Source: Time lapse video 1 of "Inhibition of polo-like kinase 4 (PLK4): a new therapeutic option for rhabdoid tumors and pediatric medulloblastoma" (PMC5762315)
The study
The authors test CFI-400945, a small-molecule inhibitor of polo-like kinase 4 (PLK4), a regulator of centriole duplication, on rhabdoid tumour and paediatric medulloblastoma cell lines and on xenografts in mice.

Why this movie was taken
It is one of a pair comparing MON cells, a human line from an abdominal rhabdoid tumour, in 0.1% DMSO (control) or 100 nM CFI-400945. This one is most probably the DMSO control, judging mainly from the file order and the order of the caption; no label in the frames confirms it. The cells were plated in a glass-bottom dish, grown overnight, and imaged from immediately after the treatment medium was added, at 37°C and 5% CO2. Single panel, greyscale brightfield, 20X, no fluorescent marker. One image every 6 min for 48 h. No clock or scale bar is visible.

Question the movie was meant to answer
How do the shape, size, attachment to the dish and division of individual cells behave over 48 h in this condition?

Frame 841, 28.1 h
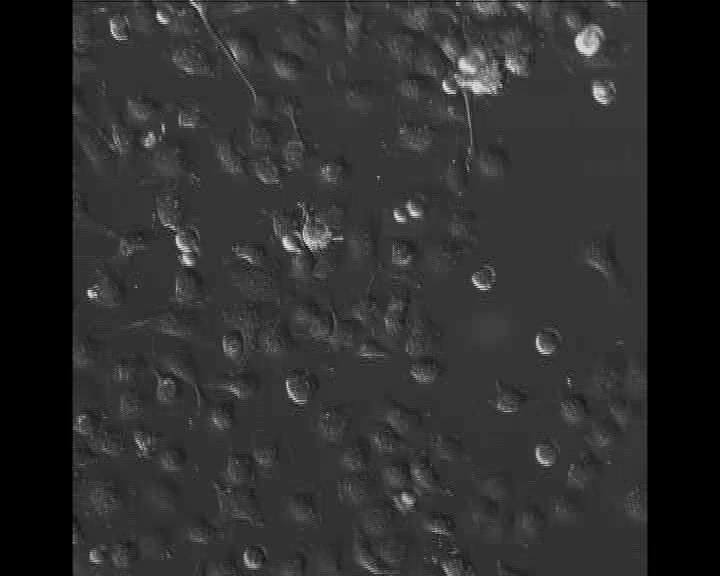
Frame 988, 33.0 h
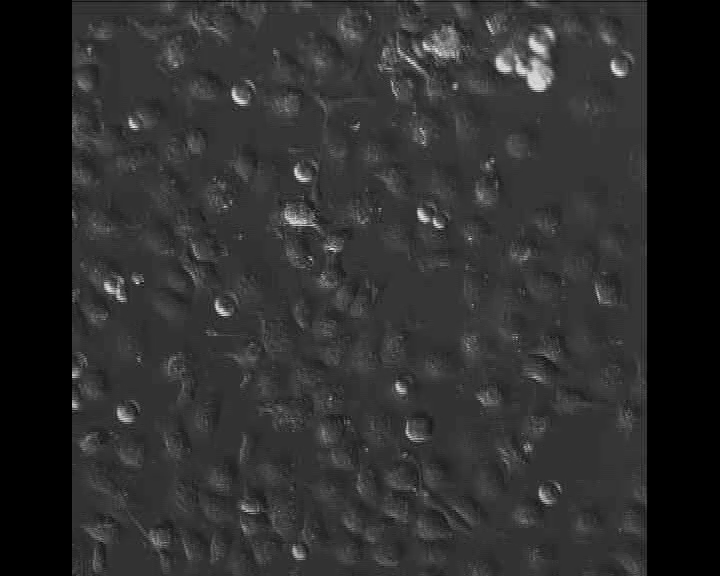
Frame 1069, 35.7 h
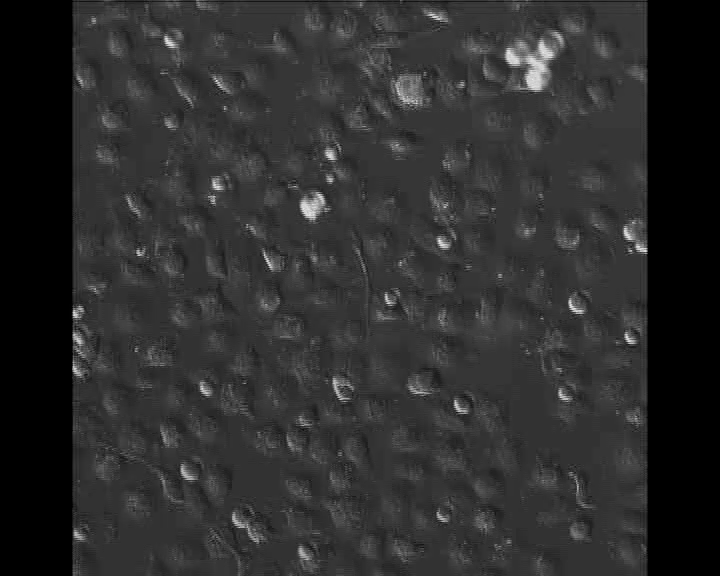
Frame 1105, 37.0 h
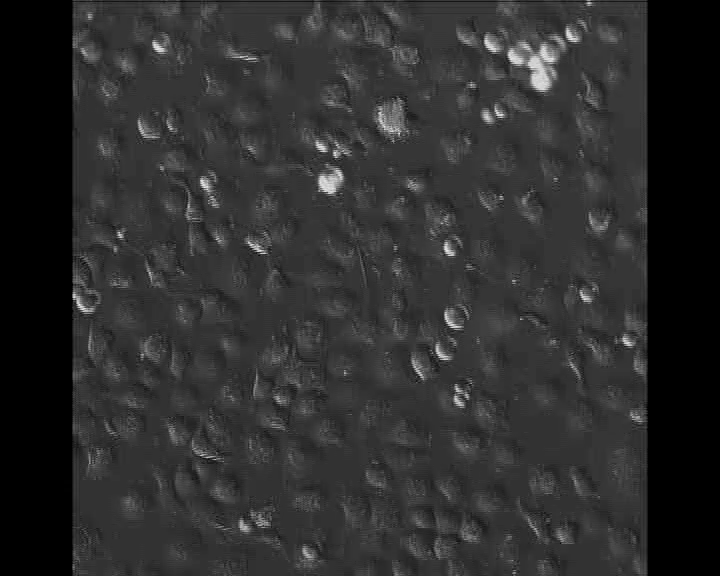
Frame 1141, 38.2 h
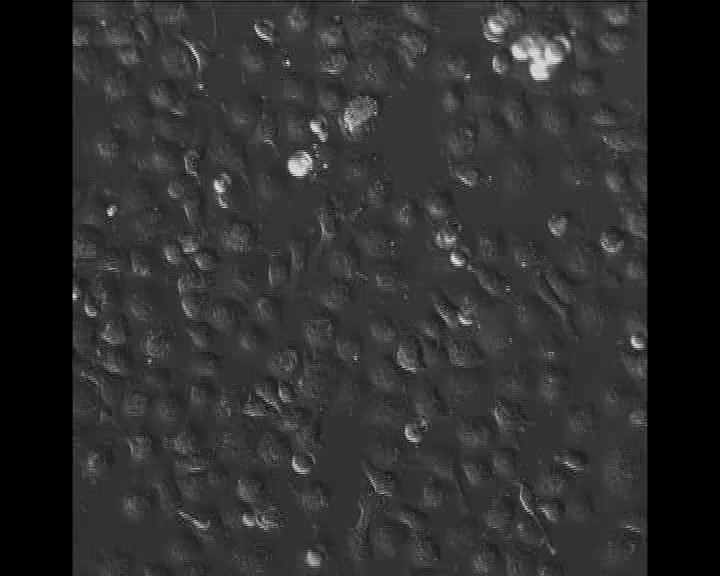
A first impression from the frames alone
A daughter cell may stay round for about 15 h after cleavage and then readhere. The doublet flattens only in part. One member is no longer bright by about 33.5 h, while a small refractile body keeps appearing in nearly the same slowly shifting place at 34.3, 35.7, 37.0, 38.2, 39.7, 41.1 and 42.5 h. At 35.6-38.4 h it sits against a flat, granular cell that could be its sister. By 42.7 h a narrow bright cell and a flatter one remain. If this is one cell throughout, a rounded post-mitotic state can last many times longer than mitosis and still be reversible, so counting it as arrested or dead would be wrong. Incomplete abscission, with the round daughter tethered to its spread sister, is one guess. Frame-by-frame identity is not proven, and a later group of neighbours could have replaced the body at about 39-41 h.

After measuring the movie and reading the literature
One daughter cell stays round for hours
In an untreated tumour-cell culture, most newborn cells flattened within an hour, but one cell, probably a new daughter, stayed round for at least 10 hours and was never shown to recover for good.

What cannot be tested comes first: the movie has no dye, nuclear or midbody marker, so viability and tethering are open; identity is unproved at 30.1-31.9 h; and the one test of lasting readhesion came out against it.

MON rhabdoid cells round up, cleave and normally flatten again. The paper's labelled figure identifies this movie as the 0.1% DMSO control. I followed 51 hand-picked cleavages. The longest bright daughter lasted a median of 0.3 h; 42 of 51 were dim within 1 h, 5 of 51 exceeded 2 h, and 1 of 51, the reported pair, exceeded 10 h. Wider linking gives 6 of 51 over 2 h and still 1 of 51 over 10 h. Picking was unblinded, and tight linking loses fast-moving cells.

The pair's mother rounds at 26.6 h and cleaves cleanly at 27.4 h; both daughters stay round until 30 h. One round body can be followed from 31.9 to 42.2 h with small steps and steady brightness and size. The suspected exchange at 39-41 h did not happen: a neighbour rounds beside the body but stays separate.

Two parts of the first account weaken. At 30.1 h a third round cell joins the pair and apparently divides at about 31.2 h; when the view clears, a doublet remains among spread processes. The old pair probably persisted, but this is inference, so the secure round time is about 10 h, not 15 h. And the flattening at 42.2-43 h is partial: a compact round body reforms at the same spot by 45.1 h and is there at 48 h, if it is the same cell.

The tether idea is not supported. The granular cell taken for the sister comes in from above, and no bridge is resolved.

Best explanation: a daughter that failed to spread and stayed loosely attached, possibly compromised, at the extreme of a tail of slow spreaders. Two shorter cases, about 2.4 h and over 3 h, keep one round body while neighbours or a sister are flat. By my reading of Fig 5A about a sixth of control MON cells score as dead or dying. A live, slowly recovering daughter is not excluded. The cause is untested.

The drug movie offers no test: none of 55 candidates was a clear two-daughter cleavage. The paper says only that control daughters reattach. The nearest result opened is PMC5823655, where imposed suspension keeps daughters unspread for hours and they later attach. What is left as new is one spontaneous, unlabelled case with an uncertain end: real, of modest interest.

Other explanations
1) Viable, reversible delay of spreading (the first reader's). FOR: the 42.2-42.6 h elongation looks active; size is stable; shorter delays exist. AGAINST: compact and round again from 45.1 h; no dye. About 0.2.
2) Identity swap at 30.1-31.9 h, the body being a daughter of the third cell, which apparently divided at about 31.2 h. FOR: four profiles crowd together. AGAINST: 42 of 51 divisions lose both bright daughters within 1 h, and spread processes appear around the surviving doublet. About 0.25; the round time would then be about 11 h.
3) Tether to the spread sister by incomplete abscission. AGAINST: the granular cell at 35.6-38.4 h comes in from above from about 34.6 h, while the dimmed sister lay at the upper right; no bridge is resolved; the thin process at 37.3-38.3 h leads to another elongated cell. About 0.1, not directly testable.
4) Engulfment by a neighbour. FOR: close apposition, loss of the bright body at 42.8 h. AGAINST: no enclosing vacuole resolved; a round body reappears. About 0.1.
5) Different cells taking turns. Rejected for 31.9-42.2 h; open after 42.7 h.
6) Compression, focus or drift artefact. Rejected: neighbours flatten in the same frames while the body stays bright.
(Rivals 1-4 are not mutually exclusive.)

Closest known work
Nearest: PMC5823655 (opened by passages). Human fibroblasts kept about 3 h in suspension after mitosis stall at abscission and, once re-plated, about 60% finish within 9 h; it cites mouse fibroblasts kept up to 12 h. Same: daughters unspread for hours can later attach. Differs: detachment is imposed and outcomes are documented. Left as new: a spontaneous, single, over-10 h case in an untreated rhabdoid culture, with uncertain outcome.
PMC7614879 (opened by passages): brightfield respreading in MCF10A, area changes within 10 min of anaphase; no hours-long failure in the passages read.
PMC5505699 (opened by passages): daughters can enter neighbours during or shortly after mitosis and the inner cell usually dies; Rap1 is known to control post-mitotic spreading. Enclosure is not seen here.
PMC10104879 (opened by passages): integrins lower matrix and strengthen cell-cell adhesion in mitosis; background.
PMC10165398 (not opened; abstract): interphase cells can round after partial loss of adhesion.

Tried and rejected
First tracker with a coordinate error, replaced in a check. Automatic event durations, contaminated by large bright non-dividing cells; replaced by 51 hand-picked cleavages. My earlier count of about 34 cleavages by eye counted one doublet twice (f52 and f70 are the same pair) and is withdrawn. A follow-strip for f70 lost the cell and one for f1003 used a wrong position; both were superseded. v002 as a comparison: no clear cleavages in 55 candidates. Three searches for spontaneous hours-long rounding of daughters found no direct match.

